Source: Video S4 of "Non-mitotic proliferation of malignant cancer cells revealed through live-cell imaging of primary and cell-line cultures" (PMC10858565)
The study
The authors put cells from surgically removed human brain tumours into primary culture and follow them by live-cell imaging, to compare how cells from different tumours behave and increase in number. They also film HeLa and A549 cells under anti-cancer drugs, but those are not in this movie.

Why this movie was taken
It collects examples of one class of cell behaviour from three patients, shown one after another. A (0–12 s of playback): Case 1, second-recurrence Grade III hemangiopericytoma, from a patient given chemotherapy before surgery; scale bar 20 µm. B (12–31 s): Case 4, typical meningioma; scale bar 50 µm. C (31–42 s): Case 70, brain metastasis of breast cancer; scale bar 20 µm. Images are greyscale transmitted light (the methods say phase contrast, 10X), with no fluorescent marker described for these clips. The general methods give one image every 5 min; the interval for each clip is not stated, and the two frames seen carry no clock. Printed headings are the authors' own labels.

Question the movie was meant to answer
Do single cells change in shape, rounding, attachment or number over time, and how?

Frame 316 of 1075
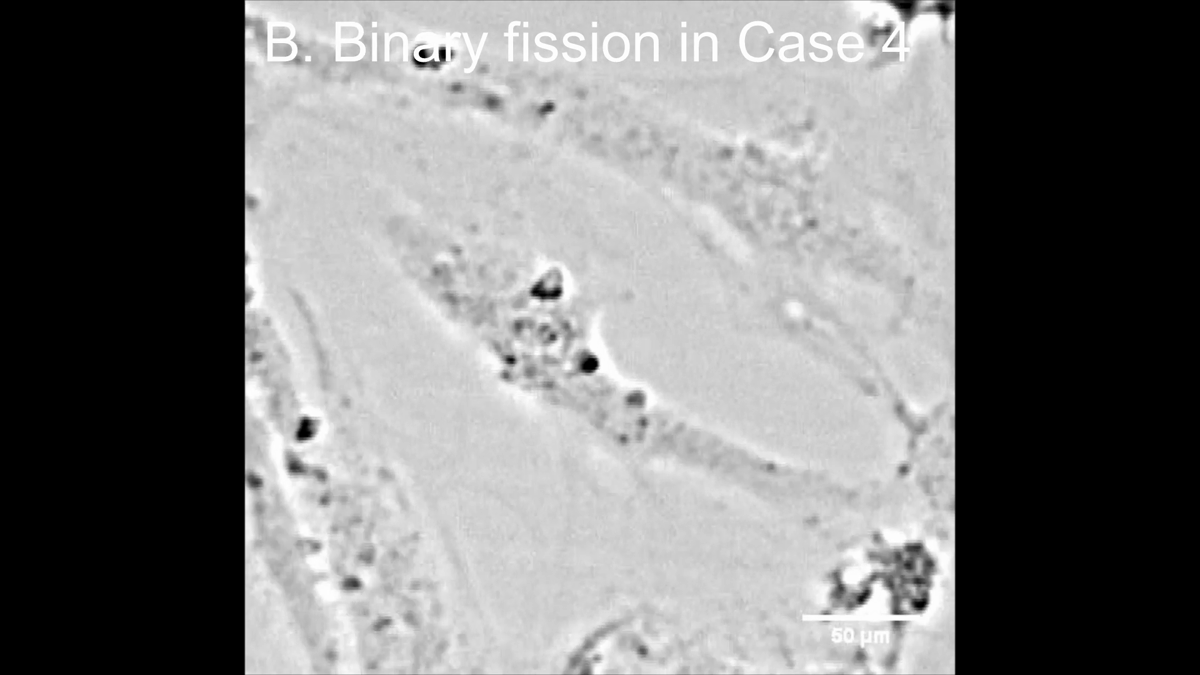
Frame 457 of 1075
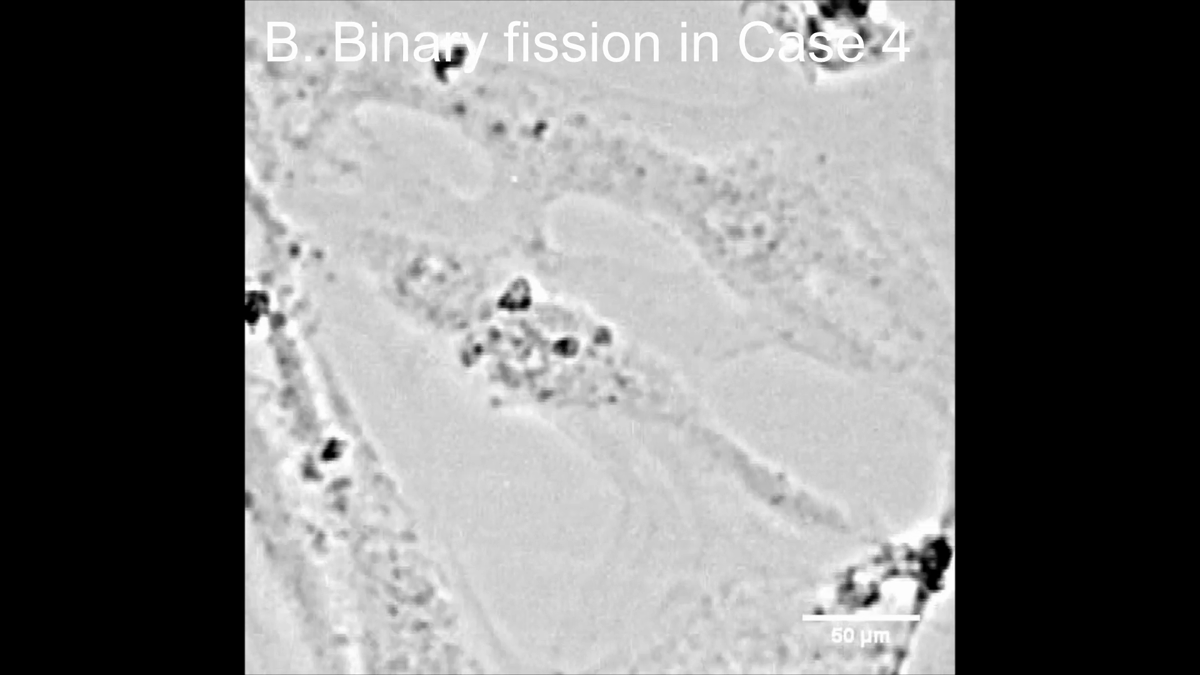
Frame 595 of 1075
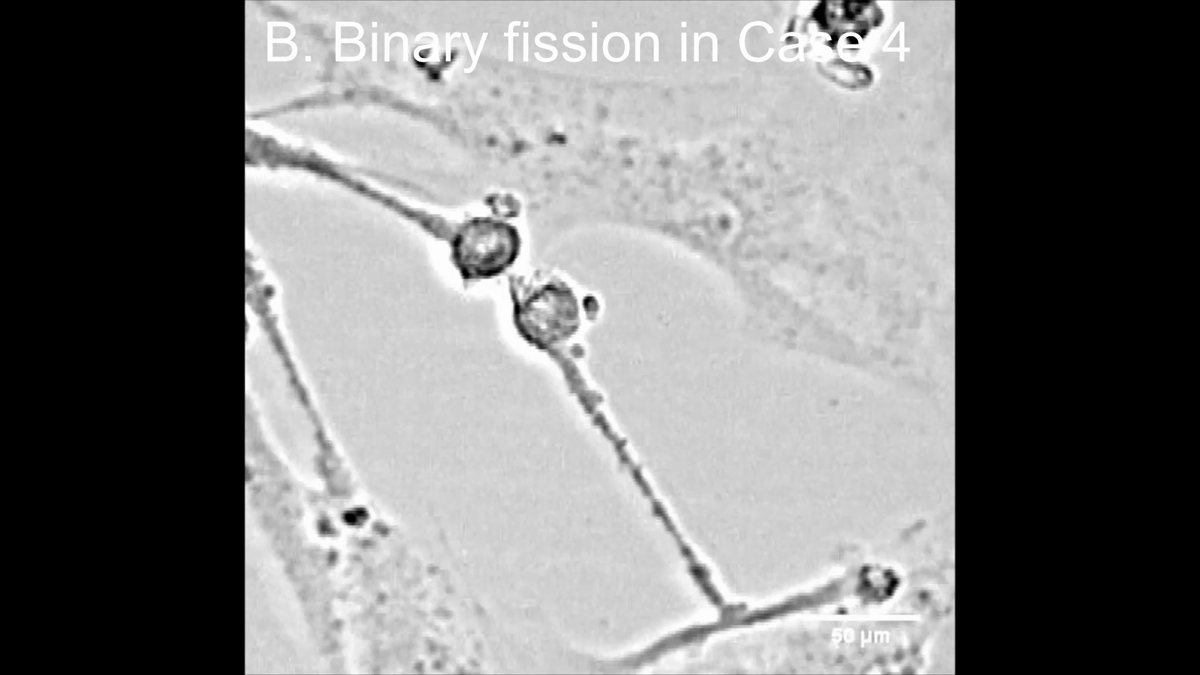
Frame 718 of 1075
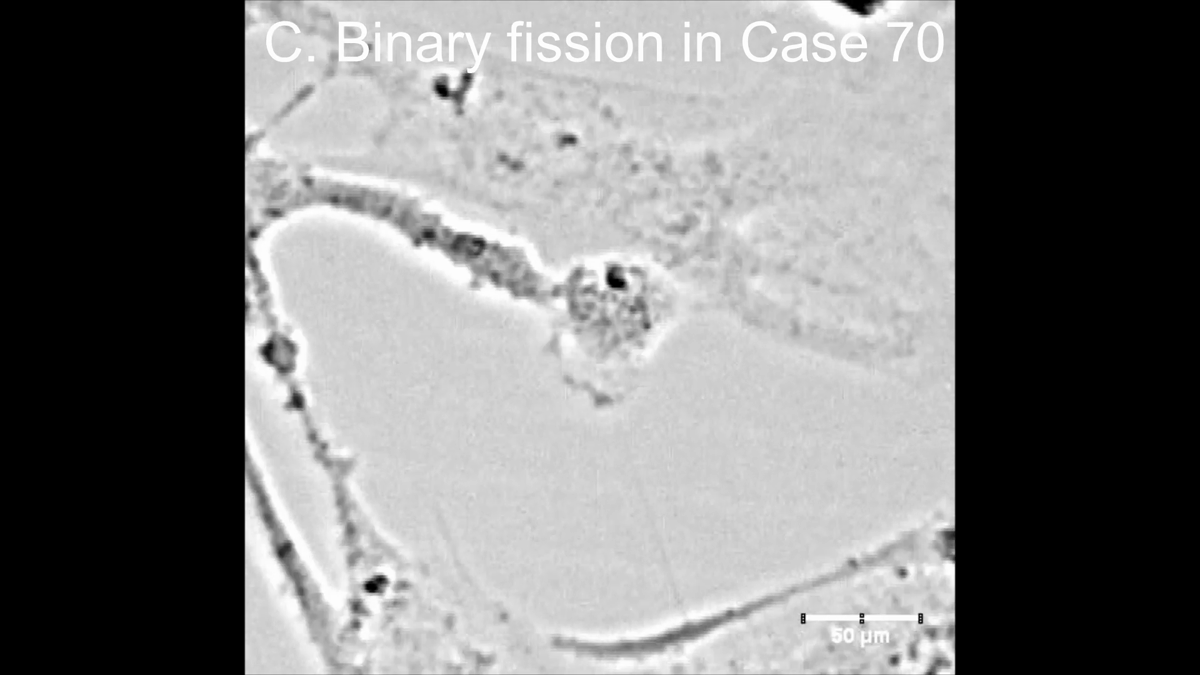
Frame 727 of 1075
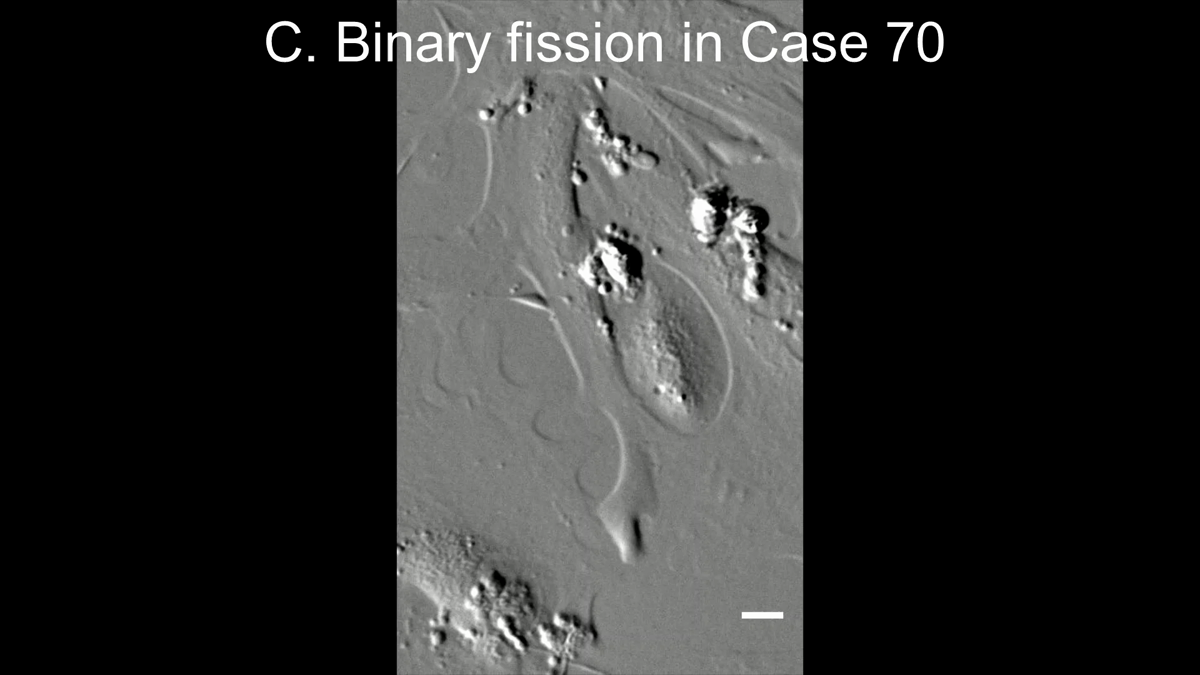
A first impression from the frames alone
The 'binary fission' example passes through a compact mitotic-like body, while two thick arms stay anchored and are inherited one each. Seen: the flat cell at 522 is a dense two-armed spindle at 553, a compact body at 583, and two similar round bodies by 595, each on one arm. The earlier notes record two separating dark bars just before division. Established: this sequence fits mitosis and cytokinesis. It differs mechanically from the Case 1 tear, so one label covers at least two processes. The arms are much thicker than ordinary retraction fibres and the division axis follows them. Whether they orient the spindle is inference.

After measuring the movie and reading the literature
A 'binary fission' tumour cell divides by mitosis
One meningioma cell that the paper lists as an example of non-mitotic 'binary fission' instead draws up into a compact body, shows two dark bars lying apart as chromosomes do in ordinary division, and pinches into two near-equal cells, each keeping one of the mother's two long arms for a while.

First, what is missing: no chromatin, tubulin or adhesion label exists for this clip, so mitosis is judged from shape, in one cell. Guidance by the arms is untested.

The paper offers three clips of brain-tumour cells as binary fission, division without mitosis. The middle one, a typical meningioma, does not look like that. The movie holds each recorded image for about ten frames, so the event spans about ten real images. The flat cell condenses into a two-armed spindle and then a compact body; aspect ratio falls from 5.7 to 1.24. One image (591) shows two dark bars across the cell with a pale zone between. Contrast along the arm axis is 132 grey levels, against 16-50 in four earlier images. The next image has two round bodies of 3704 and 3608 px, then a thin link and respreading. By established knowledge this is anaphase and cytokinesis; that the bars are chromosomes is inference. Against it: the bars are caught once, no clear plate precedes them, the angular scans were swamped by the cell edge, and the perpendicular profile is nearly as strong (122).

Each of the two daughters first carries one arm. One of two keeps it: the upper spreads into its arm, the lower loses its own between 681 and 687. The arm measures about 3.5 um, but its faint remnant still measures 2.3 um, so blur inflates width; darkness (110 against 8) is the firmer difference. Division lies at 47 degrees, the body axis before rounding at 45-49, but the arms at about 30 and 57. One cell cannot tell arm guidance from shape memory.

Among four clips labelled binary fission, one (this) has a compact phase, two (Case 1 and A549) part by a tether without one, and one (Case 70) may be two cells in contact. The label thus covers at least two shapes of event. Inheritance of both thick arms was seen in 0 of 3 other movies; a Case 70 cell in Video S5 forms the same two-armed round body but withdraws the arms first, and the authors class it as abnormal mitosis.

The paper cites Case 4 without description, and its diagram shows a tethered pair. Persisting processes and long-axis division are known (PMC7619237; PMC4872764; PMC7614879). What is left is one example in meningioma and a correction: this clip should not count as non-mitotic division without a chromatin label.

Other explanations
1. Amitosis or binary fission without chromosome segregation (about 4%). For: no DNA label; the authors' category. Against: compact phase, bars, near-equal round daughters, link; the authors describe their Case 1 example as a cell that did not round up, which does not fit this one.
2. Two overlapping cells separating (about 1%). For: dense field. Against: one body of 6820 px at 581 becomes 3704 + 3608 px at 601 after continuous shape change. This rival stays open for Case 70.
3. Display or splicing artefact (under 1%). For: repeated frames, so one independent bar image. Against: debris, arms and neighbours continue across the step.
4. Arms are bundled retraction fibres or contacts with neighbours, not cell processes. Open: apparent width 3-4 um with swellings, but the thin remnant also measures 2.3 um, so blur inflates width; the difference in depth (110 against 8) favours thicker processes.
5. Arms steer the axis, as against cortical or adhesion memory of shape. Cannot be separated here.

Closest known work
Nearest opened: PMC7619237, 'isomorphic' mitosis in endothelial and other mesenchymal-like cells; elongated cells fail to withdraw processes, and longer cells on 2D micropatterns round less. Same: long processes survive mitosis. Different: here the body becomes nearly round (1.24) and daughters near equal (1.03); there, elongation goes with unequal daughters. Left as new: one example in a meningioma cell on plain culture plastic, and that a published binary-fission example looks mitotic.
PMC4872764 (opened): cancer cells often stay elongated through mitosis in 3D collagen, long axis predicts division; more than 90% round up on 2D. Same: long-axis division. Different: 3D confinement, other tumours. Its definition (elongated = minimum aspect ratio above 1.1) would class this cell as elongated, so that mode is not absent in 2D even there.
PMC7614879 (opened): retraction fibres keep a memory of shape, position the spindle and guide respreading into the mother's footprint. Different: thin fibres, MCF10A.
Not opened, abstract only: PMC7521479, spindles align with the interphase axis despite rounding; PMC5290330, human radial glia retain their basal fibre in some divisions.
The meningioma time-lapse search returned the source paper as the only meningioma item. No reclassification of this clip turned up, but no search was aimed at comments on the paper.

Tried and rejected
Angular scans for stripe direction: dominated by the cell edge, best axis came out 125-150 deg, that is across the expected one, also at 591; they do not support the bar axis and were replaced by the centred time comparison. Perpendicular profile as control: failed, 86-122 throughout. Segmentation at 521 failed (fragments), so no flat-stage axis is given. Possible metaphase plate at 581 (profile minimum 137 at the centre): not accepted, a similar dip (147) is present at 551. Width as a separator of arm from remnant: weak (9 against 5.5 px). Mitotic duration: interval unknown. The bar profile was not run on a known mitosis elsewhere (relief contrast or small cells), so its sensitivity rests on the bars visible at 591.

